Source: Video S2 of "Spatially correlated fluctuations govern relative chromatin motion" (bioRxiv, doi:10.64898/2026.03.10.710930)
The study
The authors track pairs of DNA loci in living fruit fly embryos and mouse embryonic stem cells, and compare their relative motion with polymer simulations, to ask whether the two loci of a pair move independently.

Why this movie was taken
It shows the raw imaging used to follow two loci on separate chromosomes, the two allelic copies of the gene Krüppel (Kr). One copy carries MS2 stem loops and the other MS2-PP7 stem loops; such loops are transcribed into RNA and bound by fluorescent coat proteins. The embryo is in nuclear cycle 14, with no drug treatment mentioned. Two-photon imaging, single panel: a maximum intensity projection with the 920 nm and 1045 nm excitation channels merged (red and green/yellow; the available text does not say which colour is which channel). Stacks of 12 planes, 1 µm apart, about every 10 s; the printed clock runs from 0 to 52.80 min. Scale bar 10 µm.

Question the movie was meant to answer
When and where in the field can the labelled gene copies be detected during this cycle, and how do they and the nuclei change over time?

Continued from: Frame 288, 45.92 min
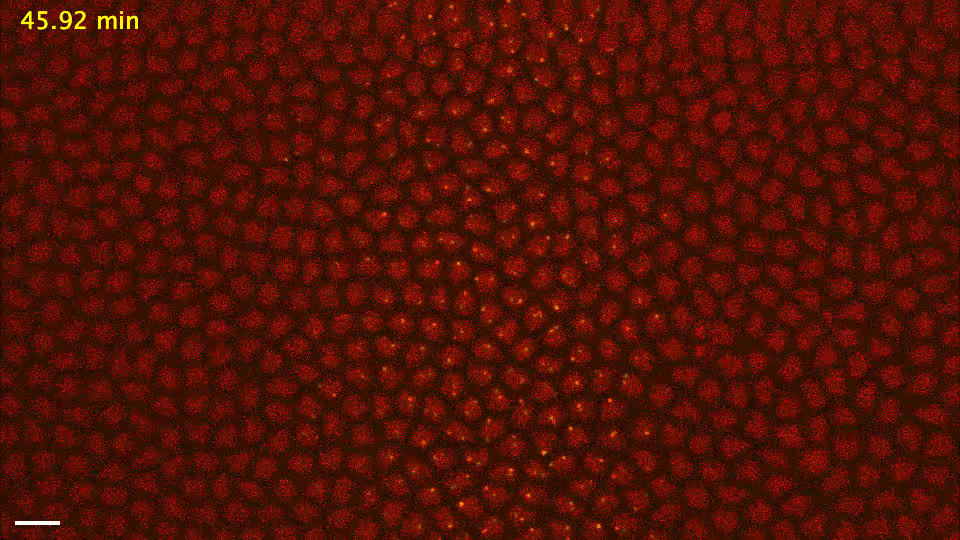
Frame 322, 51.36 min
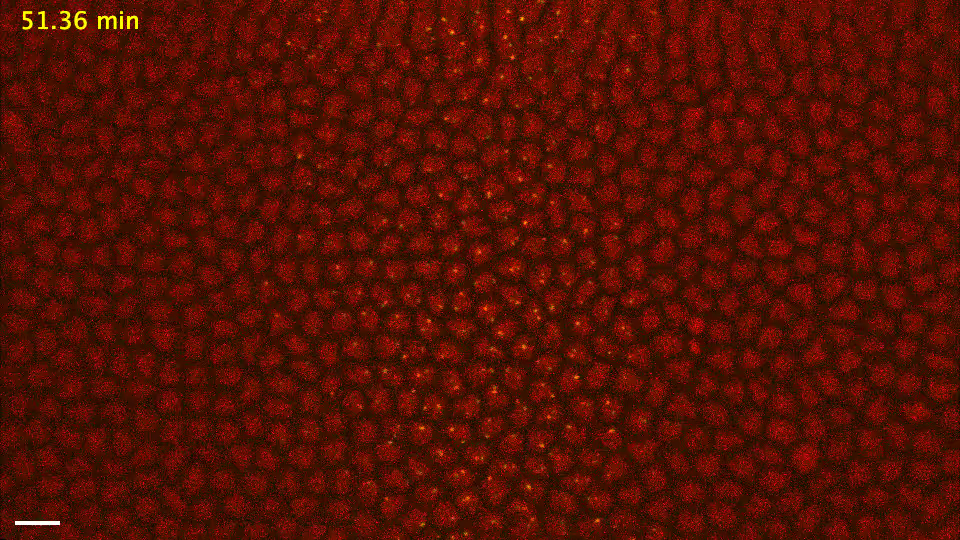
Krüppel stays on in the core while its gradual flank partly recovers. Scattered copies there rise from about 17 to 27 by 51.4 min, most clearly toward one end of the band, so the earlier loss was at least partly reversible. On the flank nearest two compact bright bodies there is little net change: an outlying allele stays visible until about 49 min and is gone by the end, while other border copies persist. Activation may have regained ground over repression on the gradual side, though a change in tissue depth could also have made faint copies easier to see. Core spots show no further clear decline, and about 30% of core nuclei have two separated alleles.

At that same end of the band, nuclei become narrower and line up in columns by about 49.6–51.4 min. Cellularization or early gastrulation movements could be stretching and tilting them, and beside the bodies the nuclear layer moves another 1–2 µm toward the band.

The bodies, much smaller than neighbouring nuclei, are already distinct by about 46.7 min and brighten by 51.4 min; they may be abnormal nuclei or fragments shifting in depth.

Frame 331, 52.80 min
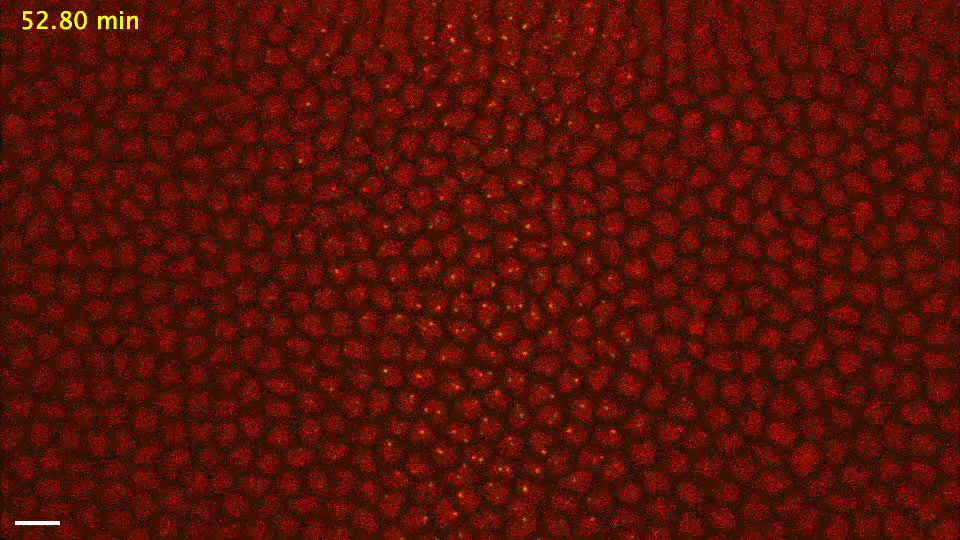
Krüppel is still being transcribed when the recording ends, with no collective shut-off. Several bright core alleles can be followed through the whole 1.4 min while neighbours flicker, so continued polymerase loading seems likely, and core brightness holds. The gradual flank keeps changing unevenly: copies continue to reappear toward the end of the band where the nuclei stand in columns, and thin out toward the other end. One outlying allele there keeps its spot throughout. Local reactivation would explain the gain, although the tilting tissue could also bring faint copies into better view.

About a quarter of core nuclei show two spots, still about 2 µm apart. These separated alleles argue against general pairing even this late, but nuclei with one spot may hold a silent, faint or paired second copy.

The nuclear layer drifts somewhat under 1 µm, mainly along the band, carrying spots and nuclei together. Shared tissue motion therefore contributes to the motion of both loci and must be separated from their movement within each nucleus. The two compact bodies beside the band become less distinct, consistent with a change in depth. No nucleus shows condensed chromosomes, so the embryo remains in interphase.

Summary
Krüppel responds to maternal and gap proteins that, from other work, confine it to a central band of the embryo. A transcribing copy gathers coat proteins on its nascent loop-bearing RNA and becomes a spot; a silent copy is invisible. At 0 min the nuclei are small and without convincing spots, probably just after mitosis. They then swell, and spots emerge by about 1.5–1.8 min, spreading across a band 90–100 µm wide by 3.2 min. Spot brightness levels off by about 6 min and visible copies peak near 13 min, with individual alleles fluctuating as polymerases probably load in bursts. The domain narrows from its gradual flank, first around 15–21 min and then strongly from about 35 to 46 min, leaving active nuclei across roughly 60 µm; lone alleles fire intermittently beyond the sharper flank. Visible copies fall from about 340 at 33 min to 180 at 46 min and core spots dim by about 30%, then hold, with partial recovery on the gradual flank after 47 min. Meanwhile nuclei narrow by 15–20% between about 20 and 42 min, probably lengthening along the apical–basal axis, and converge across the field, then become irregular after about 44 min, without dividing. Transcription continues at 52.80 min.

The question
The movie answers this clearly for detection in general, and partly for individual copies. Copies are essentially undetectable at 0 min, visible across the central band from about 2–3 min, and still visible at 52.80 min. Frames at 16.64, 27.20 and 42.24 min show the band narrowing, chiefly at its gradual flank, while most outer nuclei stay silent. About two thirds of core nuclei show two spots until about 35 min, typically 2.6 µm apart in projection, but only about a quarter do at the end, so the middle of the cycle is best for following both alleles. Nuclei swell early, slim from about 20 min, and pack more closely as those on the sharper side move up to about 15 µm toward the band; such inward nuclear flow is known before gastrulation (PMC1794437). Absent spots cannot distinguish silent from faint copies, merged channels make allele identity uncertain, and independent motion requires tracks corrected for tissue drift.

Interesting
1. The two flanks behave differently: one recedes, with partial late recovery, while the other stays with nearly the same rows of nuclei but is leaky. Convergence of the nuclei explains only a few micrometres of the narrowing. In other embryos the posterior Krüppel border moves anteriorly late in this stage (PMC1794437) as Knirps replaces Krüppel there (PMC2646127), so the receding flank is probably posterior, though the movie does not mark the axis. Confidence in the asymmetry is high, in its cause low. Imaging Krüppel with labelled Giant, Hunchback or Knirps, and in mutants, would test it.

2. Isolated alleles beyond the sharper border fire for minutes and then stop, notably around 32–42 min, while neighbours remain silent. Rare, long bursts near an activation threshold could explain this. Confidence is moderate for the events, low for the mechanism. Burst analysis against local activator and repressor levels would test it.

3. Nuclei with two visible spots become much rarer after about 35 min, yet the remaining pairs stay about 2 µm apart. This suggests that copies fall silent or too faint to see, rather than that alleles gradually approach and pair. Confidence is moderate, because paired copies would merge into one spot and depth may hide faint ones. Transcription-independent DNA labels on both homologues would separate silencing from pairing.

